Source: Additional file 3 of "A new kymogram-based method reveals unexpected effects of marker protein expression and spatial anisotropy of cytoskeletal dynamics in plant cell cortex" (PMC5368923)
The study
The authors present a kymogram-based way to measure how long cytoskeletal structures last and how far they move sideways in living plant cells. They apply it to Arabidopsis thaliana seedlings, including lines that carry the same actin probe, Lifeact, fused to different fluorescent proteins.

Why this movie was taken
It is the representative recording of the Lifeact-YFP line; a companion movie shows Lifeact-GFP. It shows pavement cells of the cotyledon epidermis of a wild-type (Col-0) seedling, normally 5 days old, mounted in water. Lifeact-YFP is expressed from the UBQ10 promoter and labels actin filaments and bundles (white on dark, single greyscale panel). Spinning disc confocal microscopy, 100x oil lens; only part of the field is usually in focus. One frame per second, 104 frames; the printed clock (min:s) runs from 00:00 to 01:43. Scale bar 10 µm. No treatment is applied during the recording.

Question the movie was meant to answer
How do the labelled actin structures behave over time in these cells, in terms of persistence and sideways movement?

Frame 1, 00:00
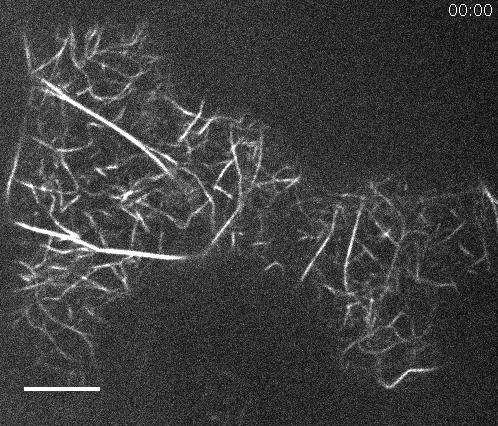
The pavement cell keeps its actin in a thin layer of cytoplasm pressed between the outer wall and the large vacuole, and here Lifeact-YFP reveals that cortical array in two populations. A few thick, bright bundles, the longest about 20 µm, run nearly straight through the body of one cell; between them lies a looser mesh of thin, dim, often curved or kinked filaments and short fragments that fills the lobes. In other work on plant epidermis, single filaments grow quickly at their barbed ends, are severed by ADF/cofilin within seconds to tens of seconds, and are zippered together by crosslinkers such as villins and fimbrins into longer-lived bundles, along which myosin XI carries organelles; myosin also helps bend and slide the actin itself.

The cell appears to hold a well-developed, mixed array, with no sign of wholesale collapse or bundling into a few cables. The frayed end of the upper bundle could be filaments joining or peeling away, or simply dipping out of the focal plane, as the dark regions probably do too. A single frame cannot show turnover: the coming seconds test which structures persist and which drift sideways, bearing in mind that Lifeact itself can stabilise or bundle actin.

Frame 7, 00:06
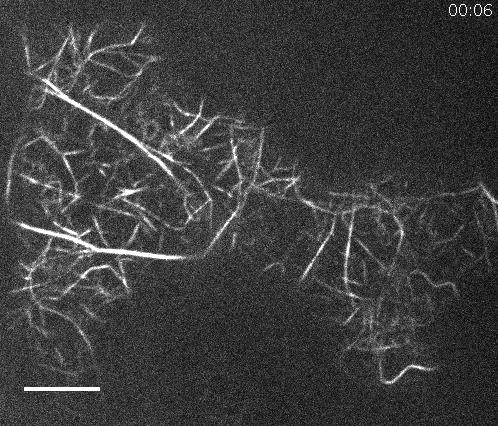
The array already divides by lifetime: over six seconds the thick bundles hold their length and position, while the fine mesh around them is extensively rebuilt. The two long bundles barely move sideways, as expected if many crosslinked filaments share the load, so losing one filament hardly matters. The upper bundle's frayed end keeps its curved side branch, and thin strands now continue beyond its tip, which favours real splayed filaments over a simple dip out of focus.

Between the bundles, short fragments vanish or change angle and a new arched filament appears near the cell's edge. In the narrow neck leading to the neighbouring lobe, a strand about 10 µm long becomes distinct over roughly three seconds. Fast barbed-end growth could do this, but so could bundling of faint filaments or their sliding into focus. In that lobe, one straight bundle tilts slightly and the kinked bundle at its far end bends without breaking, so persistence does not require immobility; myosin pulling or streaming cytoplasm probably moves them.

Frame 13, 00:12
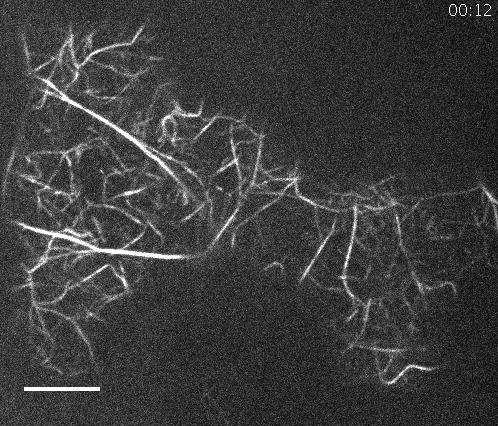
The fine mesh keeps rebuilding around the stable bundles, and one patch now reorganises conspicuously. Beside the upper bundle, filaments gather over about four seconds into a looped tangle a few micrometres across, which then resolves into a hooked strand continuous with a neighbouring filament. Myosin pulling on a partly anchored filament could buckle it this way and crosslinkers could then zip the loops together; actin wrapped around a moving organelle is the main alternative, since organelles are unlabelled here.

The upper bundle's bright end advances by only about 1 µm, but a dimmer strand fills in 2–3 µm ahead of it and briefly curls at its tip, suggesting that splayed filaments are starting to zipper onto the bundle, although growth or a focus shift could contribute. The thin loop beyond loses its far half and the arched filament near the cell's edge is reduced to one limb, so parts of such filaments last only seconds. In the neighbouring lobe, the mesh thins while a longer strand becomes distinct, again consistent with bundling; the kinked bundle there barely moves.

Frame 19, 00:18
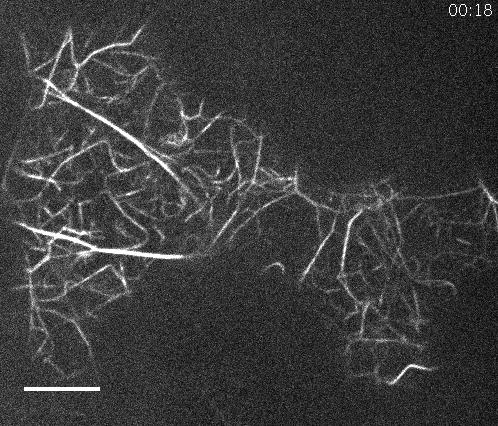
The fine cortex goes on rebuilding, and the tangle beside the upper bundle shows how: the hooked strand closes into a ring about 2 µm across by 00:16, then within two seconds opens into a short strand ending in a compact knot nearer the bundle. Such tight coiling fits myosin buckling a tethered filament, though the ring's even outline keeps actin around an unlabelled organelle plausible.

The upper bundle's shaft stays in place, but its curved side branch fades and breaks into short pieces, probably by severing. The extension at its tip keeps its length but stays dim and splayed, so those filaments have not yet consolidated into the bundle. Between the bundles, faint pieces become a continuous, sharply bent strand over about four seconds, too gradual for simple sliding into focus, so growth or bundling is likelier.

In the neighbouring lobe, the main bundle bows and its neck-side end shifts about 1 µm sideways, while longer filaments refill the thinned mesh. The kinked bundle loses its hooked end yet keeps its kink.

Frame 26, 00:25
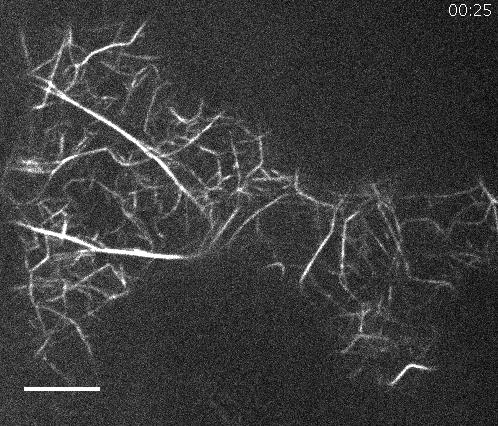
The cell is now linking its fine filaments into the bundle network. The sharply bent strand between the bundles brightens, its kink relaxes, and by 00:25 it runs onto the upper bundle's shaft, where a curved strand also meets the opposite side; zippering is likely, although simple crossing cannot be excluded. The upper bundle's dim, splayed end brightens too, carrying the clearly bright shaft about 3 µm further, mostly by 00:21, so the shaft persists while filaments are gathered in at its tip.

The compact knot reopens into a ring nearly 2 µm across, then dissolves by about 00:23, and a second, similar ring near the bundle's tip lasts equally briefly. Beside the lower bundle, a hooked strand breaks and a short piece settles along the shaft within about three seconds, consistent with severing followed by capture.

In the neighbouring lobe, the crosswise filaments largely disappear and the main bundle begins to dim, while a second bundle beside it, nearer the neck, brightens and joins the strand through the neck. The kinked bundle stays put, so thickness alone does not guarantee persistence.

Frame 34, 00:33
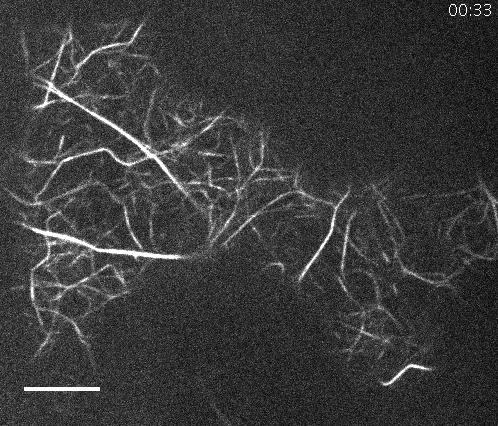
The cell continues stitching fine filaments into longer tracks. The bent strand joined to the upper bundle gains about 4 µm at its free end by 00:29–00:30. Barbed-end growth could be that fast, but a faint filament already lay along this path, so bundling onto it is at least as likely. Through the neck, separate pieces become a nearly continuous strand leading to the neck-side bundle of the neighbouring lobe. That bundle keeps brightening, while the lobe's main bundle, only a few micrometres away, goes on dimming without recovery; because neighbours change in opposite directions, bleaching alone cannot explain the loss.

Attached filaments also move while their anchors hold still. An arched filament between the bundles stays straight until about 00:30, then bows by 00:32, while its foot slides roughly 1.5 µm along the lower bundle; myosin pulling or cytoplasmic drag probably drives this. A short stub on the lower bundle tilts, flattens against the shaft and disappears by 00:30, consistent with capture, though disassembly would look similar.

In the lobe, parallel central filaments are replaced by a curved one, but the kinked bundle stays put and regrows a short hooked end.

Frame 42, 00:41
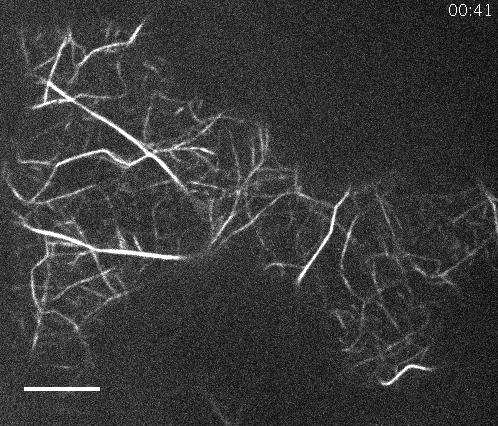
Bending now ends in breakage in the fine mesh, while the bundles keep acting as anchors. The arched filament standing on the lower bundle goes from a smooth bow to a sharp kink by 00:36–00:37, its upper part fades by 00:38, and by 00:40–00:41 only short stubs remain beside the bundle. Compressive buckling, perhaps from myosin pulling, followed by severing at the kink fits this order; cofilin is a likely helper, since in other work it severs bent regions of actin more efficiently (PMC10111394). The peaked strand nearby behaves alike, losing the part beyond its bend while its straight anchored part survives.

Assembly offsets this loss. Short pieces beside the upper bundle become a curved strand meeting its shaft by 00:38, and a straight filament crosses the lower bundle without being captured, so contact alone does not guarantee zippering. In the neighbouring lobe, a thin strand from the small hooked filament reaches the bright neck-side bundle by about 00:38, while the mesh is rearranged around the stationary kinked bundle.

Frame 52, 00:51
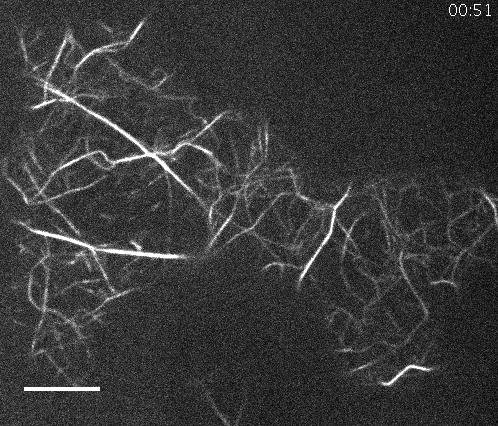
The cell breaks one of its linking strands and reconnects it within seconds, so the tracks outlast their individual filaments. The bent strand running onto the upper bundle splays into thinner filaments by 00:43 and parts by 00:44–00:46, leaving a hooked end on the bundle side; by 00:48 a kinked bridge closes the gap, with a slack loop beside it. Severing under tension or bending, then zippering of overlapping ends, is likely, though one filament sliding past another would look similar. Across the bundle, its counterpart brightens, buckles and curves toward the neck, perhaps pulled by myosin.

New links also form: a strand about 6 µm long joins the bent strand's far foot to the lower bundle by 00:48, and the upper bundle's tip extends as a thin strand to the neck by 00:51. Meanwhile, the broken arch's stubs shrink to one short piece, so severed remnants are mostly lost. In the neighbouring lobe, a long bent filament replaces finer mesh around the unmoved kinked bundle.

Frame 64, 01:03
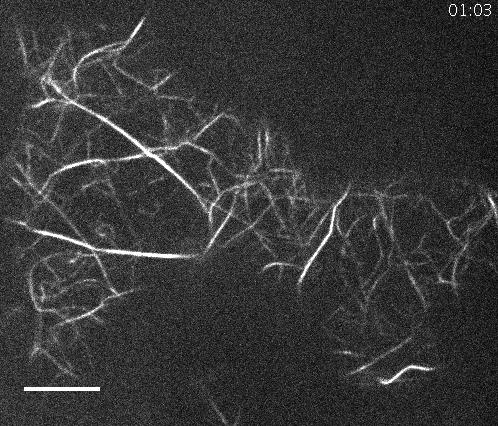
The cell turns its improvised bridge into a smooth track: the kink and slack loop beside the upper bundle compact by 00:55–00:57, and by 01:01–01:03 one gently curved strand runs to the bundle. On the other side of the crossing, the doubled strand narrows and straightens too. Myosin tension taking up slack, with crosslinkers zippering the overlaps, would explain this; selective loss of the looped filaments is the alternative.

Near the lower bundle, a short fragment gives way at 00:54 to a crescent and by 00:55 to an even ring about 2 µm across, which glides about 1 µm, becomes a dim disc by 00:59 and then stays within roughly 1.5 µm. The even outline and the disc suit actin around an unlabelled round organelle shifting in depth, whereas the preceding fragment suits a curling filament.

The upper bundle's outer end splits by 00:53, leaving a short piece alongside, and reconnects at a new angle by 01:03. In the neighbouring lobe, the lower limb of the long bent filament brightens into a straight 9 µm filament along a faint path already present, so bundling is likelier than new growth, while its corner with the upper limb fades. The lobe's main bundle is now reduced to faint pieces, but the kinked bundle stays put.

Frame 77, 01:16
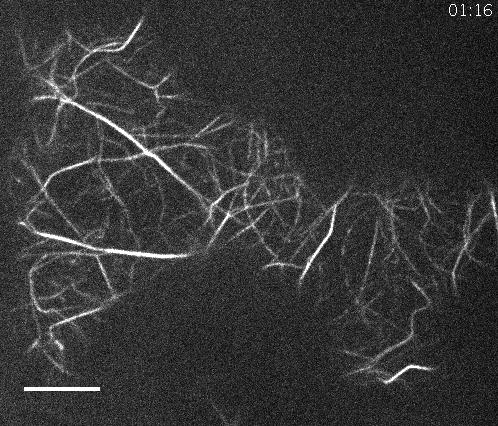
The cell is closing its tracks into a network, although one existing junction comes apart. The smoothed strand extends about 5 µm beyond its former foot and by 01:10 reaches the lower bundle's outer end, where the link persists. A second connection forms from its middle: a faint filament touching the lower bundle by 01:04 brightens, and by 01:15–01:16 an unbroken link of about 12 µm joins strand and bundle. Since the faint path came first, bundling along it is likelier than growth alone. Past the crossing with the upper bundle, the counterpart splits lengthwise from 01:05; by 01:10 one strand forms an arch while the other lies straight, up to about 2 µm away. This looks like unzippering, perhaps as myosin pulls the strands apart, so bundling is reversible without disassembly.

In the neighbouring lobe, the 9 µm filament curves at its end and by 01:10 is again continuous with the bent strand above it, re-forming an 18 µm path beside the fixed kinked bundle. Rejoining of existing filaments explains this better than new growth.

The disc near the lower bundle resolves into a ring again, flattens by 01:10, then opens by 01:16. Its near-constant position still suits an organelle, but its changing outline makes a coiled filament more plausible than before.

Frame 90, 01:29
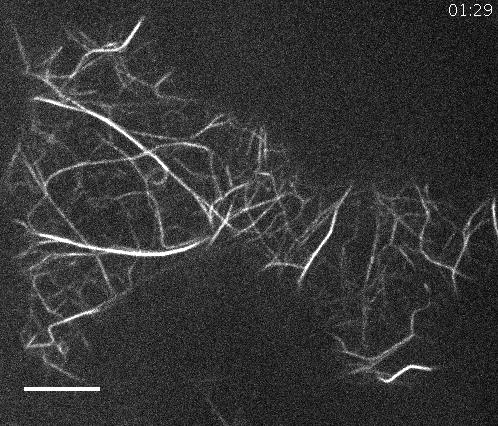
The cell builds another link between its two main bundles while an older one fails. A faint curved filament hangs from the smoothed strand close to where it crosses the upper bundle; it reaches the lower bundle by about 01:20, first with a hooked foot, and by 01:29 is a distinct 12 µm link. The faint path preceded the brightening, and two parallel strands merge along it at 01:23–01:28, so bundling probably contributes more than new growth. The earlier link from the middle of the smoothed strand meanwhile loses its upper half by about 01:22–01:25. The lower bundle's inner end lengthens by 2–3 µm after about 01:20 and closes its gap to the strands at the neck, and the separated arch turns down to rejoin a filament leading to the same junction.

The upper bundle's frayed outer end resolves into one smooth branch and a thinner strand beside it, probably through re-sorting by zippering.

The ring by the lower bundle shrinks to an arc by 01:18, then to a fragment that has almost vanished by 01:22, favouring a coiled filament; another ring forms against the upper bundle from 01:25. In the neighbouring lobe, the long bent path loses its upper section, yet the kinked bundle stays fixed.

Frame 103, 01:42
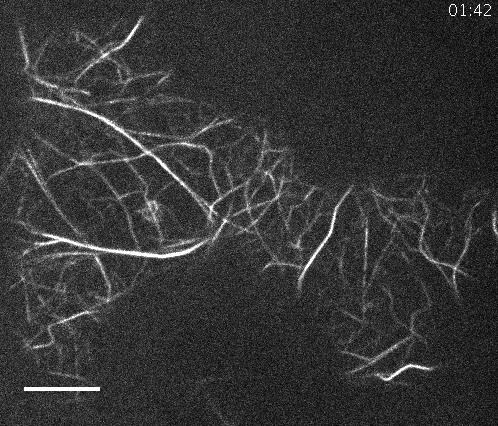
The cell carries a ring of actin along the newest link between its two main bundles. The ring leaves the upper bundle, dims to a disc on the link by 01:36, then brightens into a knotted coil that has moved about 5 µm toward the lower bundle since 01:33. Myosin XI moving an actin-coated organelle would explain this slow, directed travel, so I reopen the organelle reading for this ring; a coil of filament dragged along remains possible.

The network also exchanges links. Short pieces restore the older, half-lost link from the middle of the smoothed strand to the lower bundle, again about 12 µm long, by 01:40–01:42, so connections can be rebuilt along nearly the same path. At its far corner, the smoothed strand lets go of the oblique strand there and of the thin link to the lower bundle's outer end by 01:36. Above the upper bundle, a kinked bundle straightens by 01:36, probably under tension.

The two main bundles and the neighbouring lobe's kinked bundle hold their places to the end, so the cell combines a long-lived framework with connections remade within seconds.

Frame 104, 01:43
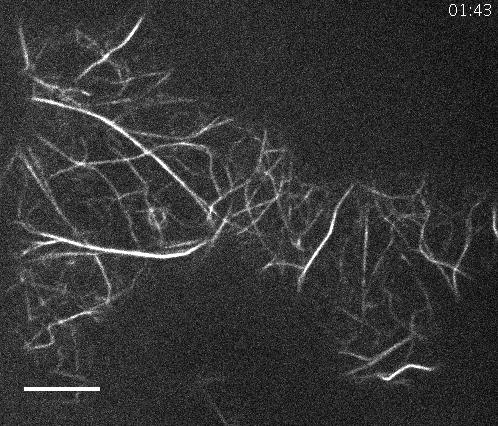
In the last second the cell leaves its framework unchanged, while the actin coil on the first link between the main bundles opens again into a ring about 2 µm across with a dark centre. Its centre lies roughly 1 µm closer to the lower bundle, in line with its earlier travel, although part of that shift comes from the change in outline. Both readings survive: actin around an unlabelled organelle carried by myosin, or a filament loop loosening as it is dragged. An organelle marker would be needed to decide. Both 12 µm links persist, so the ring moves without visibly breaking the link it sits on.

Over the whole recording, the main bundles and the neighbouring lobe's kinked bundle persist for over 100 seconds with little sideways movement, whereas fine filaments bend, break and reconnect within seconds. Crosslinking probably stabilises the bundles, but this line alone cannot show how much Lifeact-YFP contributes to that persistence.

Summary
The pavement cell keeps its cortical actin as a few long-lived bundles with a fast-changing mesh of finer filaments between them. Lifeact-YFP shows both main bundles from 00:00 to 01:43, and the kinked bundle in the neighbouring lobe also lasts throughout. Around them, filaments bend, break and rejoin within seconds. An arch buckled, kinked and broke at 00:30–00:41. A strand joined to the upper bundle by 00:25, parted at 00:44–00:46, was bridged by 00:48 and was smooth by 01:03. From this strand, links about 12 µm long reached the lower bundle: one by 01:16, which lost its upper half by about 01:22–01:25 and was restored by 01:40–01:42, and another, beside the crossing, by 01:29.

The bundles also change: the upper one reaches about 7 µm further toward the neck by about 00:55, and its outer end repeatedly frays and reforms. Severing, zippering by crosslinkers and myosin pulling probably drive this, as in other plant epidermis, but none is labelled here. The result is a durable set of tracks with replaceable connections.

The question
The movie answers this partly. Persistence rises broadly with bundling: thick bundles last over 100 s, connecting strands tens of seconds, and many fine filaments only seconds. There are exceptions: one bright bundle in the neighbouring lobe fades steadily from about 00:20 and is largely lost by 01:16. The main bundles' shafts stay in place within about 0.5 µm, except toward their outer ends: the upper bundle's last few micrometres are rebuilt along a branch 1–2 µm aside. Attached filaments slide, bow or separate by 1–2 µm. The frames at 00:00, 00:41 and 01:43 show the contrast best; 00:30–00:41 and 01:05–01:10 show sideways movement. Focus limits some lifetimes, recording length caps the longest, and averages need kymograms. One line cannot reveal Lifeact-YFP's own effect.

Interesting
The array coarsens: many short fragments at 00:00 give way to fewer, longer strands by 01:43. After scaling for brightness, traced pieces in the main cell fall from about 45 to 24 and their mean length rises from about 4.5 to 7 µm; the companion Lifeact-GFP movie shows no comparable lasting trend. This could be net bundling, a response to mounting or illumination, or partly bleaching of dim filaments, since signal falls throughout. I am moderately sure of the trend, but not of its cause. Longer recordings at several light doses, z-stacks and a different actin probe would test it.

Two bright bundles about 5 µm apart in the neighbouring lobe meet opposite fates: one is largely lost by 01:16, while the other brightens and remains. Local crosslinking or anchoring may differ. I am fairly sure of the fates, and bleaching cannot explain them, though focus could contribute to the loss. Z-stacks and villin or fimbrin mutants would help; photobleaching could test whether the lasting bundle exchanges its actin.

Rings about 2 µm across recur, and the last travels about 5 µm along a link at 01:33–01:42, roughly 0.5 µm/s. It may be actin around a myosin-carried organelle or a dragged coil; I am undecided. The probe itself may also contribute, because strong Lifeact-YFP expression induces small actin rings in tobacco pollen tubes (PMC5540898), and loops appear in the Lifeact-GFP movie too. Organelle markers, myosin XI mutants and weaker expression would discriminate.

